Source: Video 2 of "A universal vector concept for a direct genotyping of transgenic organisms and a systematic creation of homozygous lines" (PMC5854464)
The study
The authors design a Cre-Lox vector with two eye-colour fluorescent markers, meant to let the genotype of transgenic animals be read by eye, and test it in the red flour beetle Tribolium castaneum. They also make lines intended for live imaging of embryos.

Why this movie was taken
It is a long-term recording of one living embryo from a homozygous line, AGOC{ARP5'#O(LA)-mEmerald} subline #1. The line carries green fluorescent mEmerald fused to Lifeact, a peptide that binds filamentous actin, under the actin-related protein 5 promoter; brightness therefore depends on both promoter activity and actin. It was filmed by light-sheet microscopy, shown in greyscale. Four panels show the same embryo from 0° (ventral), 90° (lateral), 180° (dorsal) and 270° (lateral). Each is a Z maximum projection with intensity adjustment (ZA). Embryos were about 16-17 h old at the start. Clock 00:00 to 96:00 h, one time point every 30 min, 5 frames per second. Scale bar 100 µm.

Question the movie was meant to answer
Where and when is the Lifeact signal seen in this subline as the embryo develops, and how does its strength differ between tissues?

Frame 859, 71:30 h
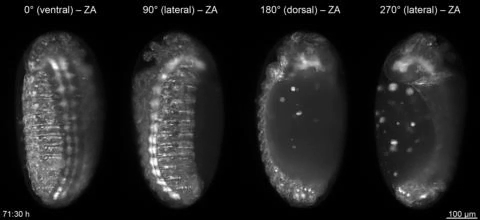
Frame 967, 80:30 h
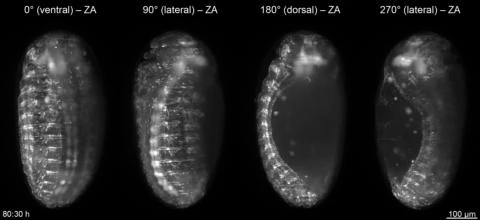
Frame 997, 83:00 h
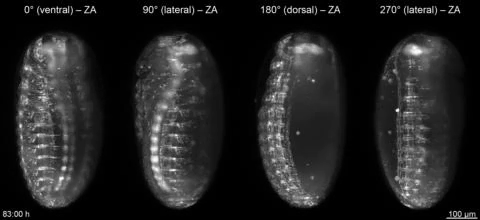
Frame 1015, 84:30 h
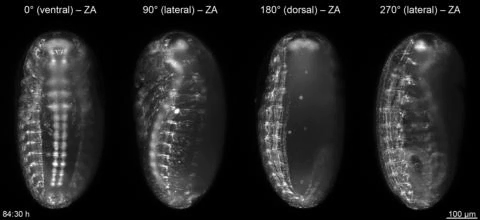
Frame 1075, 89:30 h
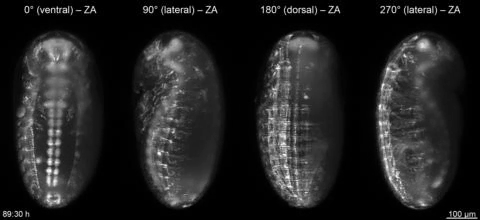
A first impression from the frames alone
Dorsal closure changes gear soon after a transient abdominal squeeze and wrinkling of a sheet behind the head. Seen: the flank creeps for tens of hours and nearly stalls to about 78:00. At 78:30-79:30 a sheet behind the head wrinkles and the abdomen narrows briefly. From about 81:00 to 83:00 the 270° flank then crosses most of the exposed yolk. Established: Tribolium amnion and serosa rupture and withdraw before final closure. Inference: the covers hold the flanks back mechanically, and their removal, or the pull of the contracting serosa, releases them. The lag of about two hours suggests release may not be the only step; flank muscle or edge actin may also need to mature.

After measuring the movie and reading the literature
Beetle flanks speed up after embryo membranes withdraw
In two of two beetle embryos the body sides close fastest over the yolk roughly three to five hours after the surrounding membranes peel back, a sequence already described for this beetle; part of the rush in the side view is the embryo rolling, and whether the membranes had held the sides back was not tested.

What is untested comes first: these movies cannot show whether the membranes hold the flanks back. Nothing was cut, blocked or marked, and there are two embryos at 30-minute sampling.

The event itself is real. In Video 2 the flanks rise at about 1.2-1.6 degrees per hour at 60-70 h and almost stop at 74-78 h. A sheet behind the head wrinkles at 78.5 h. At 79.0 h the posterior end is narrower than in any of 17 earlier time points in three of four views, and the front end is wider in all four. By 79.5 h the posterior flank is bright and segmented. Closure then accelerates.

The 270° view exaggerates this because the embryo rolls. The angle of uncovered yolk between left and right flank edges cancels roll. Measured without prior readings, it falls by 8, 14, 30 and 22 degrees in the successive hours from 80 to 84 h; a guided measurement gives the same peak hour. Meanwhile the gap midline turns by about 22° between 82 and 84 h and the nerve cord moves with it, so a little under half of the 270° movement then is roll.

Not every measurement agreed. My guided trace suggested an immediate step as the membranes cleared, but the unguided gap does not show it, and brightening could imitate it. I do not claim it.

Video 3 also accelerates after membrane events, peaking at 77-78 h in both methods, so the order holds in two of two embryos. Its unguided trace is noisy, and no squeeze is resolved. Video 1 ends before this stage. Both late embryos became healthy adults.

This is known biology. In this beetle the amnion breaks, and the contracting serosa pulls the joined layers back, squeezing the abdomen and snapping over it. Closure passes through early waves, a fast flank phase and a slow finish. That the sheet here is amnion and serosa is inferred.

On cause, the peak comes about 2.5-5.5 h after the membrane events. Published embryos without a serosa keep the phases, although closure is slower overall, and embryos whose membranes never rupture still extend their flanks, which meet on the belly. Membranes therefore clearly affect where the flanks go; control of when they speed up remains open. The first reader's caution about a further step is sound.

The source paper's Figure 4 skips this window and the passages read do not mention it. Only a rough roll-corrected time course is left as new.

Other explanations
(1) Membranes act as a brake and their removal releases the flanks (about 20% as main cause of the fast phase). For: withdrawal precedes acceleration in 2 of 2 embryos. Against: peak speed comes about 2.5-4.5 h (Video 2) and 3-5.5 h (Video 3) after the membrane events; an immediate step at clearing is not robust; with rupture blocked by Tc-zen2 RNAi the flanks still advance and meet ventrally. (2) Pull of the contracting serosa (about 15%). For: the serosa drives withdrawal. Against: serosa-less embryos keep the three kinetic phases, though more slowly overall. (3) A separate later step in flank or amnion actin (about 40%). For: the lag; transverse amniotic F-actin after serosal loss. Untested here. The rest is combinations or unknown. (4) Entirely roll (under 5%): the roll-cancelling gap accelerates by two methods in Video 2. (5) Drift, focus or splice (under 3%): mid-egg widths are stable. The needed tests (cutting or blocking membranes, a tissue marker, 2 min sampling, 3D tracking) cannot be run on these files.

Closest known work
Nearest: PMC4786423 (opened), same beetle: rapid bilayer withdrawal squeezes the abdomen; amnion initiates, serosa drives; without rupture flanks close ventrally. PMC3828757 (opened), same beetle: three-phase closure with a fast flank phase, phases kept without serosa. Left as new: only a rough roll-corrected gap time course and the rupture-to-fast-phase interval in two embryos; neither was stated in the passages read. PMC11274815 (opened): withdrawal and closure with markers after zen1 RNAi, no flank speed in passages read. PMC12705995 and PMC7536231 not opened.

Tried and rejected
Immediate step of closure at 79-79.5 h: claimed from guided edges, withdrawn after the unguided gap did not show it. Dynamic-programming edges in the 180° and 270° views locked on the rim or yolk cells and were discarded. Unguided edges failed at 83.5 h in Video 2, in isolated bands caught by yolk cells, and mostly before 74 h in Video 3. Outline threshold 12 hid the squeeze. The 270° edge alone was rejected as a speed measure because of roll. Video 3 squeeze: looked for, not found.

